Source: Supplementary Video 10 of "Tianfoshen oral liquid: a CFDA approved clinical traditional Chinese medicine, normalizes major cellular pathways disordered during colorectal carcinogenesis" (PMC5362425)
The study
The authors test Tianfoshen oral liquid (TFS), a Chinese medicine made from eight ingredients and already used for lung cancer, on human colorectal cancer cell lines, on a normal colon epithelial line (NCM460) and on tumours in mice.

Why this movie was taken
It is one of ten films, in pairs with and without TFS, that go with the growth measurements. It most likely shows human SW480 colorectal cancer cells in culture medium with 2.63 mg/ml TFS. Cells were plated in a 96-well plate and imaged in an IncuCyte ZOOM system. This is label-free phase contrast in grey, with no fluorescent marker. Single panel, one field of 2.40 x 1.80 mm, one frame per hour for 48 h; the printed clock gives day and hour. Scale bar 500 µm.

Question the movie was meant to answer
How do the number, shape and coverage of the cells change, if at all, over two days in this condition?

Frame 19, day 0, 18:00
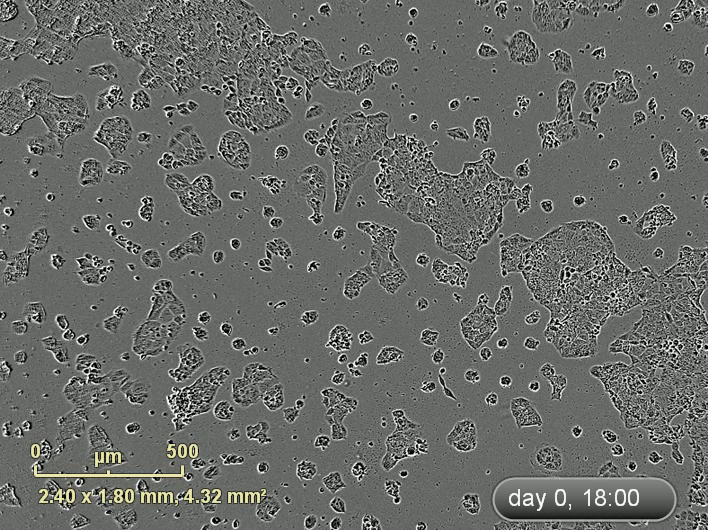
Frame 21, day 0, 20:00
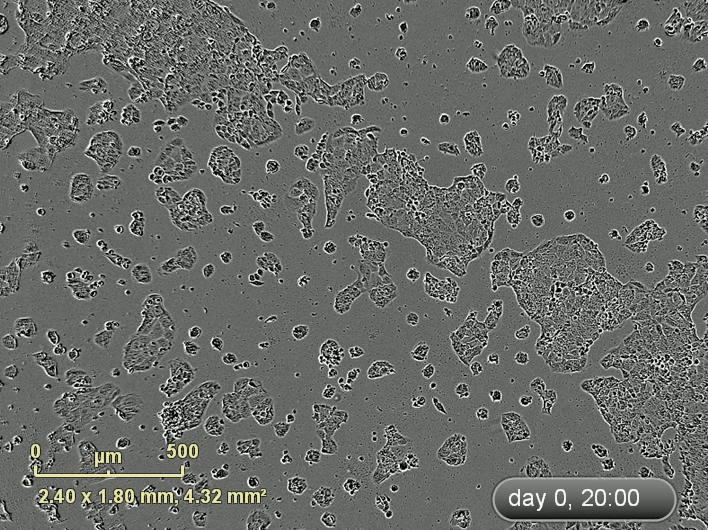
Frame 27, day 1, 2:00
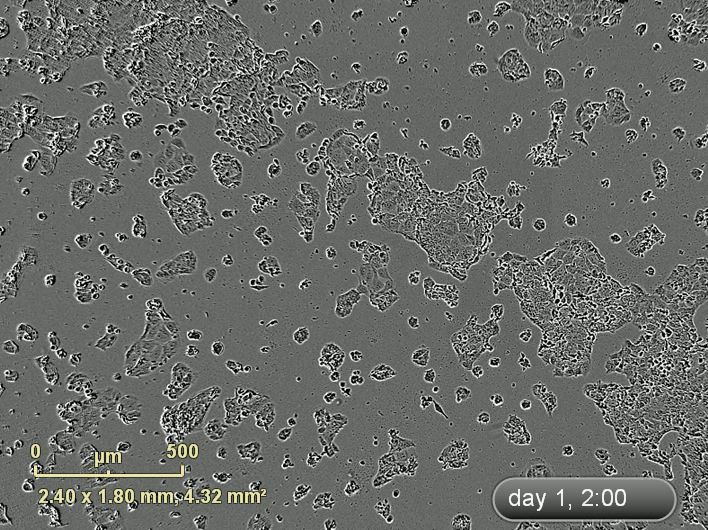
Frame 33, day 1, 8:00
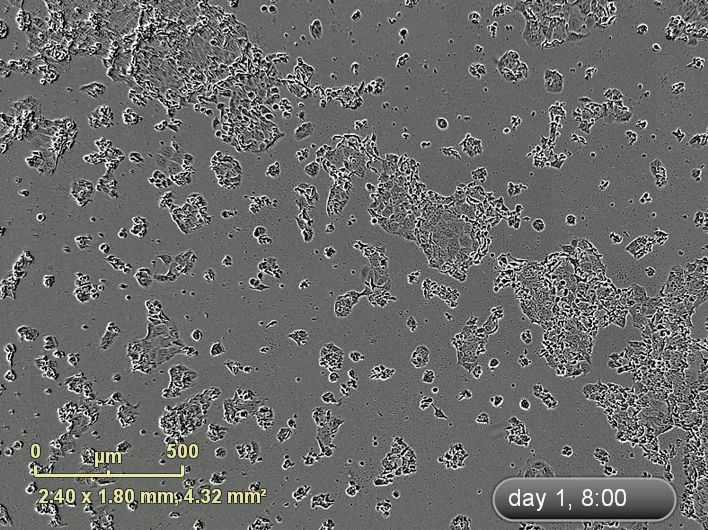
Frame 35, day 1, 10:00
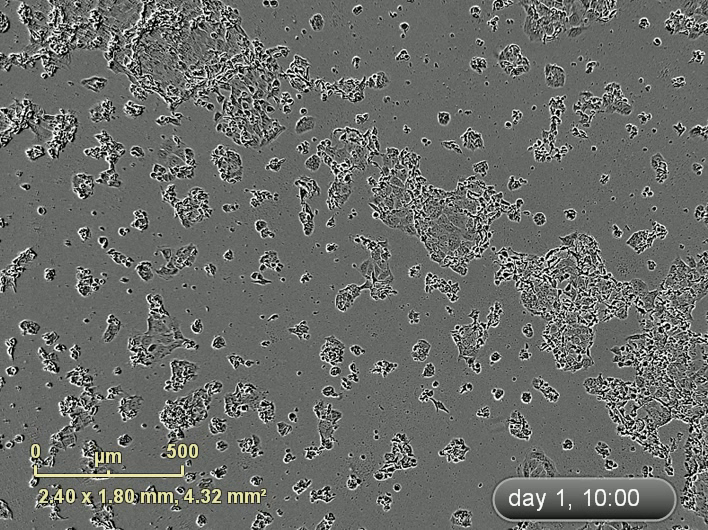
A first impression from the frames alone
Delayed, field-wide switch from fusing, expanding epithelium to contracting mesh after about 20 hours. Seen: islands fuse and gain floor until about 18:00 to 21:00. Coverage then stalls, and between about 23:00 and day 1, 2:00 separate islands and small clusters coarsen into narrow refractile cells with gaps. The stall comes before the shape change. Groups that do not touch turn within a few hours of each other, so a signal spreading through one sheet is not enough. Crowding fits poorly because small groups with free floor also turn. Inference: a slowly building effect, such as a damage threshold, depletion of a short-lived junction or adhesion protein, or an effect that needs passage through one cell cycle. The time of drug addition relative to frame 1 is unknown.

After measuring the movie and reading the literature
Treated cancer cell islands stop growing, then crumble
In one treated well of colon cancer cells, growth of the cell islands fades over about 18 hours, after which 37 of 59 clusters both shrink and turn coarse and bright, while none of 20 in the probable untreated partner well does both.

What cannot be tested comes first: this is one field of one well, with no replicate and no marker of death, junctions or cell cycle. The change is seen; its cause is inferred.

The first reader saw something real. Coverage climbs from 34% to 44% at about 18 h and falls to 36% by 48 h, while flat polygonal cells become narrow and bright with gaps between them. Of 59 scorable clusters, 44 turn bright and 37 both turn and shrink. In the probable untreated partner well 3 of 20 turn and none does both.

The timing holds best for large islands: 4 of 4 peak in area at 18-21 h and begin to turn at 23-25 h. Over all clusters it is loose, with half-rise from 17 to 41 h. Whether growth stalls first is not settled. Cluster by cluster, area peaks first in 36 of 41, but the whole-field curves bend together at 16-17 h, and my onset rule is biased late. Growth is slower than in the partner from the first four hours, so it fades rather than halts. Timing does not follow size, but the share that turns does (11/18 in the smallest class, 10/10 in the two largest), perhaps because small clusters are mostly halo.

The film's identity probably needs correction. Stage jitter marks the imaging run: this film shares it with s011, not with s019 and s020, which share theirs with each other. Cell appearance agrees. It is most likely DLD-1 with 2.63 mg/ml TFS, Supplementary Video 2. Loss of growth also resembles the DLD-1 bars, but the same measure fits the other two pairs poorly, so it counts for little.

Read this way the finding is mostly expected. TFS went in about 30 min before scanning, and the paper's DLD-1 IC50 falls below this dose between 12 and 24 h. Slowly building toxicity is the best account. Against a simple apoptosis reading, the paper measured apoptosis in HT-29, yet the HT-29 well does not crumble at this dose. Cells might instead come apart before they die: toad-venom bufalin shrinks and disconnects HCT116 cells, and ouabain at pump-blocking doses detaches epithelial cells. The reported sparing of NCM460 speaks against strong pump block.

What is left as new is small: an hourly course of fading growth, then crumbling. Replicate DLD-1 wells with a caspase reporter and a membrane dye, with TFS and with bufalin alone, would decide; adhesion first predicts gaps before caspase signal.

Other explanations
1. Loss of adhesion before death, for example toad-venom steroids (Venenum Bufonis is an ingredient) blocking the sodium pump: about 20%, may coexist. For: cells separate while still attached; high ouabain detaches epithelial cells. Against: human NCM460 reported unaffected up to 10.5 mg/ml (Figure 1B); HT-29 and SW480 wells do not crumble. Needed test (death marker against gap time): cannot be run here.
2. One cell cycle needed before damage shows: about 10%, may coexist. For: the delay is near a cycle length (established knowledge). Against: growth slower within 4 h and half-rise spread over 24 h. Cycles are not resolved.
3. Crowding or medium depletion: about 4%. Against: the partner reaches 88% coverage without turning, and timing does not follow area or density. For: the fraction turning rises with area, though halo may explain it.
4. Focus or display artefact: under 3%. Floor and single cells stay sharp, coverage falls, the same-run partner lacks it.
5. Signal spreading through one sheet: under 5%. Separate clusters turn, and onset is alike at all depths.
6. Fault of this one well: about 5%, not excluded; one field only. The dose series in Figure 1A argues against it.

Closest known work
PMC4685085 (opened), nearest: bufalin, a toad-venom compound, in HCT116 colorectal cancer cells. Same: time- and dose-dependent inhibition, cell shrinkage, enlarged spaces and lost connections between cells, apoptosis. Differs: pure compound, other line, fixed endpoints. Left as new: only the hourly course in DLD-1 under TFS, with growth fading before the crumbling.
PMC5643381 (opened): herbal formula SRVF loosens cancer colonies and causes detachment-linked death. Same kind of break-up; differs in herbs and lines, and loss of adhesion is called rapid.
PMC6539428 (opened): ouabain above 300 nM detaches epithelial cells; bears on rival 1; pure compound, MDCK and CHO cells.
PMC6600962, PMC4229651 (search results only): other agents on DLD-1. PMC6470413 (search result only): TFS in lung cancer patients.

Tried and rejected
Subpixel-registered texture: dominated by interpolation jitter; replaced by whole-pixel shifts. Loose mask: merged clusters; its per-object results not used, its whole-field curves kept. Rim-to-centre wave: half-rise later in the depth, onset not; not claimed. My first report said the stall does not come first and size does not matter; the per-cluster count favours stall-first in 36 of 41 and shows more turning in larger clusters, so both statements were withdrawn. Alphabetical file order (main = Video 10): rejected by jitter pairs.

